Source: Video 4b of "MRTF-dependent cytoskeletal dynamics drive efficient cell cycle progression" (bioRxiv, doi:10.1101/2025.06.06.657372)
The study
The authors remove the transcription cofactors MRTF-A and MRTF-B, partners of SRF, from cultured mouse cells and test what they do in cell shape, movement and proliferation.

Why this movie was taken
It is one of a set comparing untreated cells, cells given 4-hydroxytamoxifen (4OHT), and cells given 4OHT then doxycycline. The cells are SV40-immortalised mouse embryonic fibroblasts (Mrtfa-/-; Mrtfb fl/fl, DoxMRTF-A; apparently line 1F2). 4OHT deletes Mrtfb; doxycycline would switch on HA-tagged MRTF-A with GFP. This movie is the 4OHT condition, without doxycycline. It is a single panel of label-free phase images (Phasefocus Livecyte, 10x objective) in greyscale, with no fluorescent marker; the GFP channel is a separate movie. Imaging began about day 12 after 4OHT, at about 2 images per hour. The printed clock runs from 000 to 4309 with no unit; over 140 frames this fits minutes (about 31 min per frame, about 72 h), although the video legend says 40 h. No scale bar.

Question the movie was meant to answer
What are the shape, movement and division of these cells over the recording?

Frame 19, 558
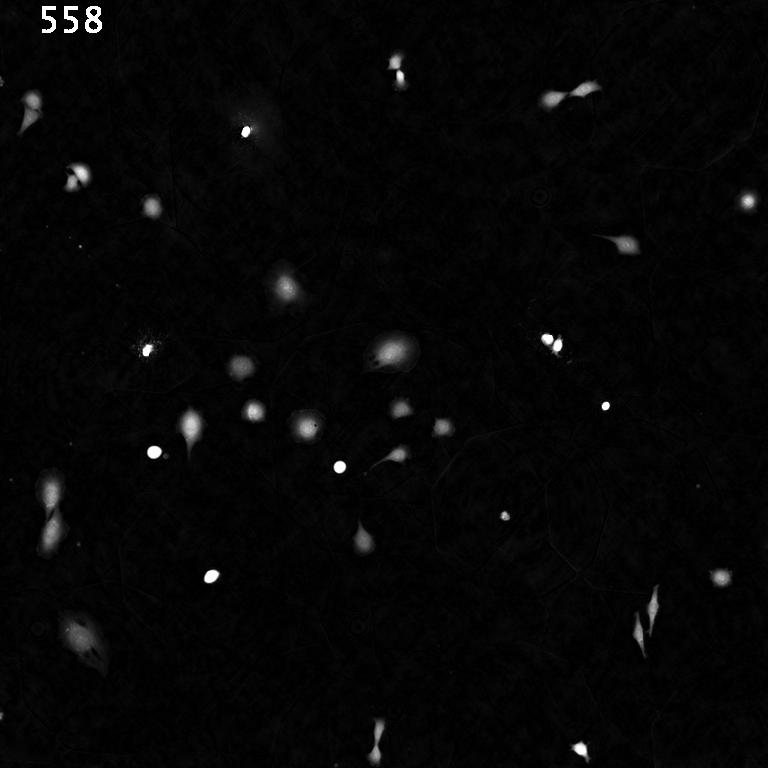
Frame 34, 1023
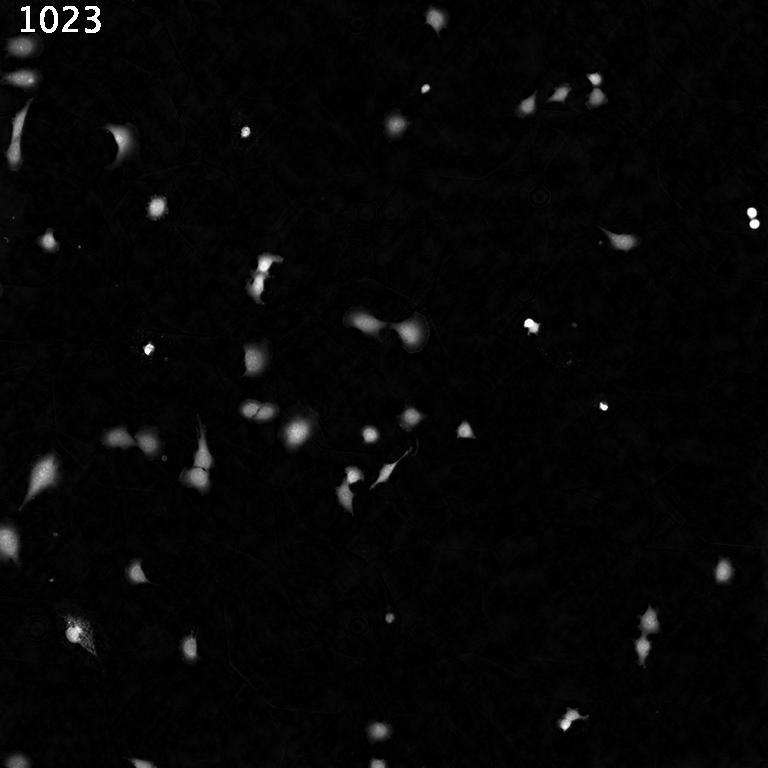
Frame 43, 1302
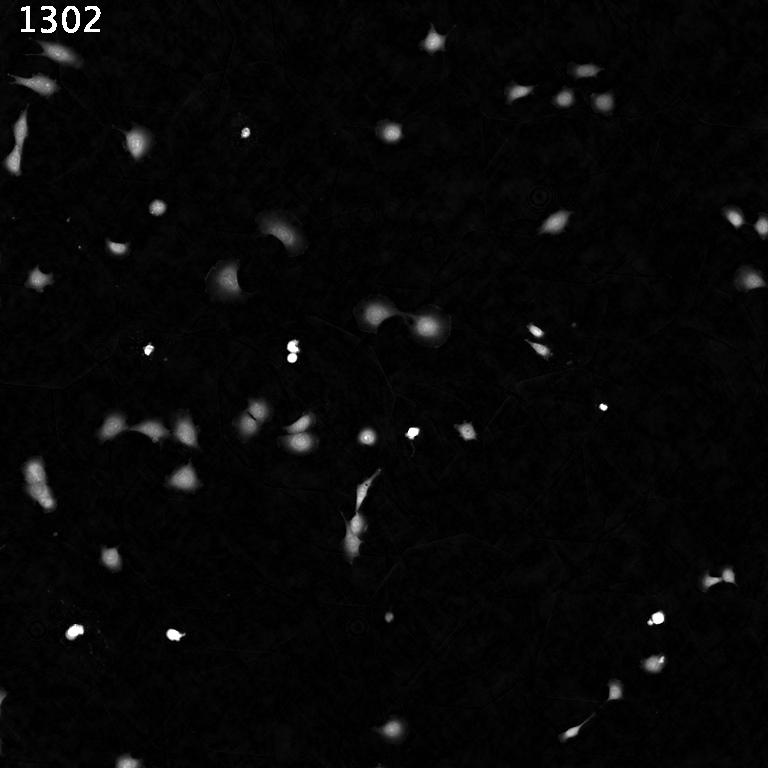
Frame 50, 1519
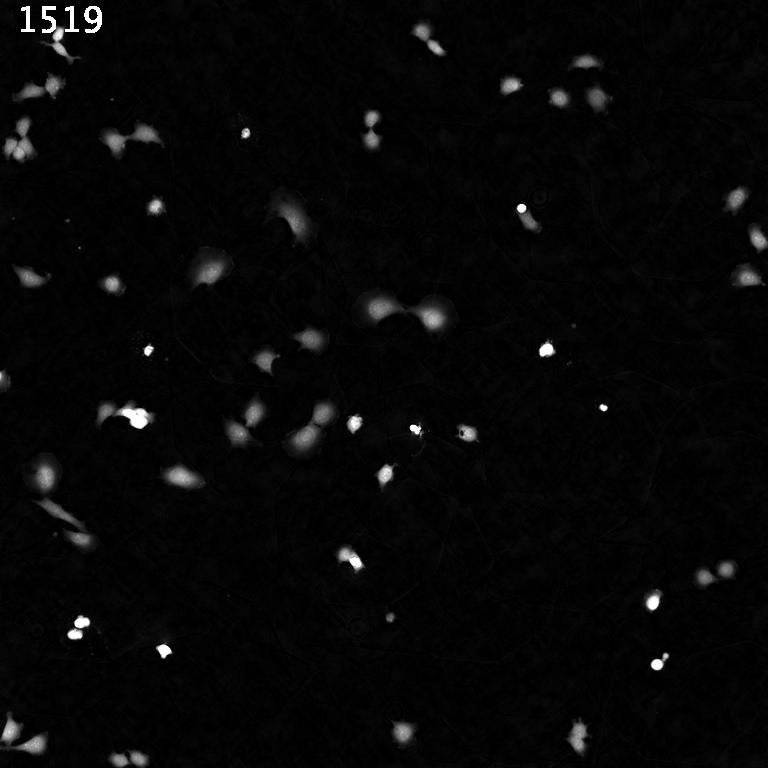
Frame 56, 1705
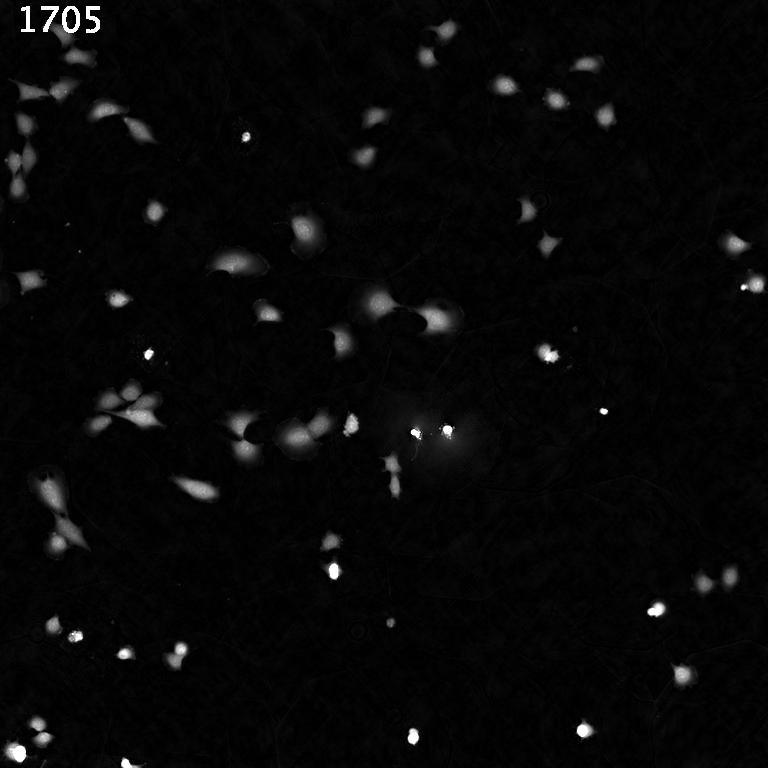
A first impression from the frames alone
A condensed unit written off as dying seems to recover after most of a day and found a four-cell rosette. Seen: the broad elongated cell collapses by clock 093. A compact neighbour reaches the condensed body by about 558. A dense, lobed one- or two-body unit then stays close to this site in nearly every sampled frame until about 1860, re-spreading only partly (for example 1302). It re-spreads as a two-lobed unit at 1860-1891, condenses again around 2201-2325, re-spreads from 2387 and becomes a four-cell rosette by about 3286, which then barely moves. The notes treat the early collapse as probable death and the later dense cell as a separate story, but position suggests one continuous unit. Known: fibroblasts can round or bleb reversibly, and recovery from early apoptosis has been described in other cells. Inference: either the collapsed cell recovered, or the neighbour stayed condensed beside a corpse for about 20 h and then recovered. Both would be unusual, and both would make collapse a poor death criterion here.

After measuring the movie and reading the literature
The collapsed cell probably died; its neighbour made four
The cell thought to have revived most likely died and was knocked loose, while a living neighbour that had crawled up to it stayed, divided twice and made the four-cell cluster, although the half-hour gap in which the bodies separated was not filmed.

The step that decides this case was not filmed. The reported recovery is not supported, but it is not excluded either.

A broad cell collapses between frames 2 and 3 and leaves fragments on the substrate. Its dense core then stays within about 5 by 7 pixels to frame 21. At frame 13 a pale lobe appears and its displayed intensity falls by about a sixth, as a failing membrane would give, although no dye shows it. A small active neighbour crawls about 40 pixels and touches it at 17-21. At frame 22 an out-of-focus body lies over the pair. Frame 23 has three bodies, frame 24 two dense ones and a spread cell, and frame 25 only that cell. It rounds at 31, is two at 32, and the two daughters divide at 102-107 to give the rosette. The dense unit of the first day is thus mostly a pair of poorly spread, motile daughters. Their joint contraction at 72-77 reverses.

Which body stayed at frame 23? Behaviour favours the neighbour: it was spread and attached at 18-21, whereas the collapsed body had not moved for hours. The retained cell has intensity for one cell (35,100), not for both. Against this, the frame 23 body matches the collapsed one in size and brightness, both departing bodies are smaller, and 35,100 is 24-38% above the neighbour's 25,400-28,200. Dense forms of the live cell at 25, 28 and 31 look the same, so that match is weak. I put death of the collapsed cell and founding by the neighbour at 0.85, and a swap at 0.10.

Four other spread cells in this movie collapse and leave lasting dense bodies. None of the four visibly re-spreads. One lies alone for over 60 h. In the other three, live cells later touch or cover the body, and at lower left a neighbour arrives and divides beside it, which repeats the confusion. The detector needs a lasting body, so quick recoveries would be missed. No recovery was seen in two other phase movies, but one candidate was not inspected and a fragmenting death in 3b escaped the detector, so they are weak controls.

The paper reports rounding, slow movement, weak adhesion, little growth and no significant caspase difference; none of the parts viewed follows these events. Recovery from late apoptosis after inducer removal is known; this movie gives no sound evidence for it. For these five collapses, sudden collapse with fragments fits death; rounding alone does not show it. Cause and death itself are untested.

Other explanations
1. Identity swap: the neighbour left and the collapsed cell re-spread (the recovery claimed). FOR: the unfilmed step; frame 23 likeness; 35,100 exceeds the neighbour's last isolated reading. AGAINST: the neighbour was attached and spread at 18-21; the collapsed body had been fixed for about 9 h, with a pale lobe and an intensity drop; it would have to spread between frames 23 and 24; 0 of 4 similar cases visibly recovered. About 0.10.
2. The neighbour stayed and kept or engulfed part of the dead body. FOR: the 24-38% excess intensity. AGAINST: no inclusion is visible, and two dense bodies leave. About 0.03; it gives no recovery.
3. The two-lobed unit is corpse plus neighbour. AGAINST: one body at frames 25-29; two moving bodies only after the rounding at 31. About 0.01.
4. One body at frame 32 is a passing floater. FOR: a small floater passes at 28-31. AGAINST: round cell at 31, equal cores at 32, two cells that later spread and divide. About 0.01.
Artefact: saturation is real in dense frames and limits every corpse value; drift is a few px; no repeated frames.

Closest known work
Nearest opened: PMC6170572 (passages), a review of anastasis; cells including NIH3T3 fibroblasts recover from late apoptosis after the inducer is washed away. Same: the idea proposed. Differs: no inducer or wash-out here, and tracking does not support recovery. 
PMC6994697 (opened, passages): quantitative phase of cell death, with rounding, blebbing, loss of contact and a steep mass fall at membrane rupture. Same: condensation, lobing and a display-intensity step. Differs: it has caspase and propidium markers. 
PMC6414319 (not opened; abstract): non-apoptotic blebbing in freshly plated human embryonic stem cells, a lead for the daughters' reversible contraction. 
PMC5712531 (not opened; abstract): fibroblasts can engulf dead cells. 
What is left as new: nothing established.

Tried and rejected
Intensity continuity through dense frames: not usable, saturation makes the pair read 30,000-44,000 at frames 58-60 and 72-77. Matching the frame 23 bodies by size and brightness: did not identify the corpse, and leaned against my reading. GFP 4a at the scaled site: mean 8.6-12.3 against field 9.1-11.8, nothing. Collapse detector: the index case plus four in 4b, but it demands a lasting dense body, so recoveries within about 4 h would be missed and it gives no recovery rate; 0 in 3b includes missing the death at a check, where the body fragments, so the between-movie counts are not a fair comparison. Long-lived dense bodies, 25 in 4b against 4 and 2: mostly unidentified, confounded by density and cell size. 5b site viewed: no matching collapse. Literature search on misassigned corpses: nothing relevant.

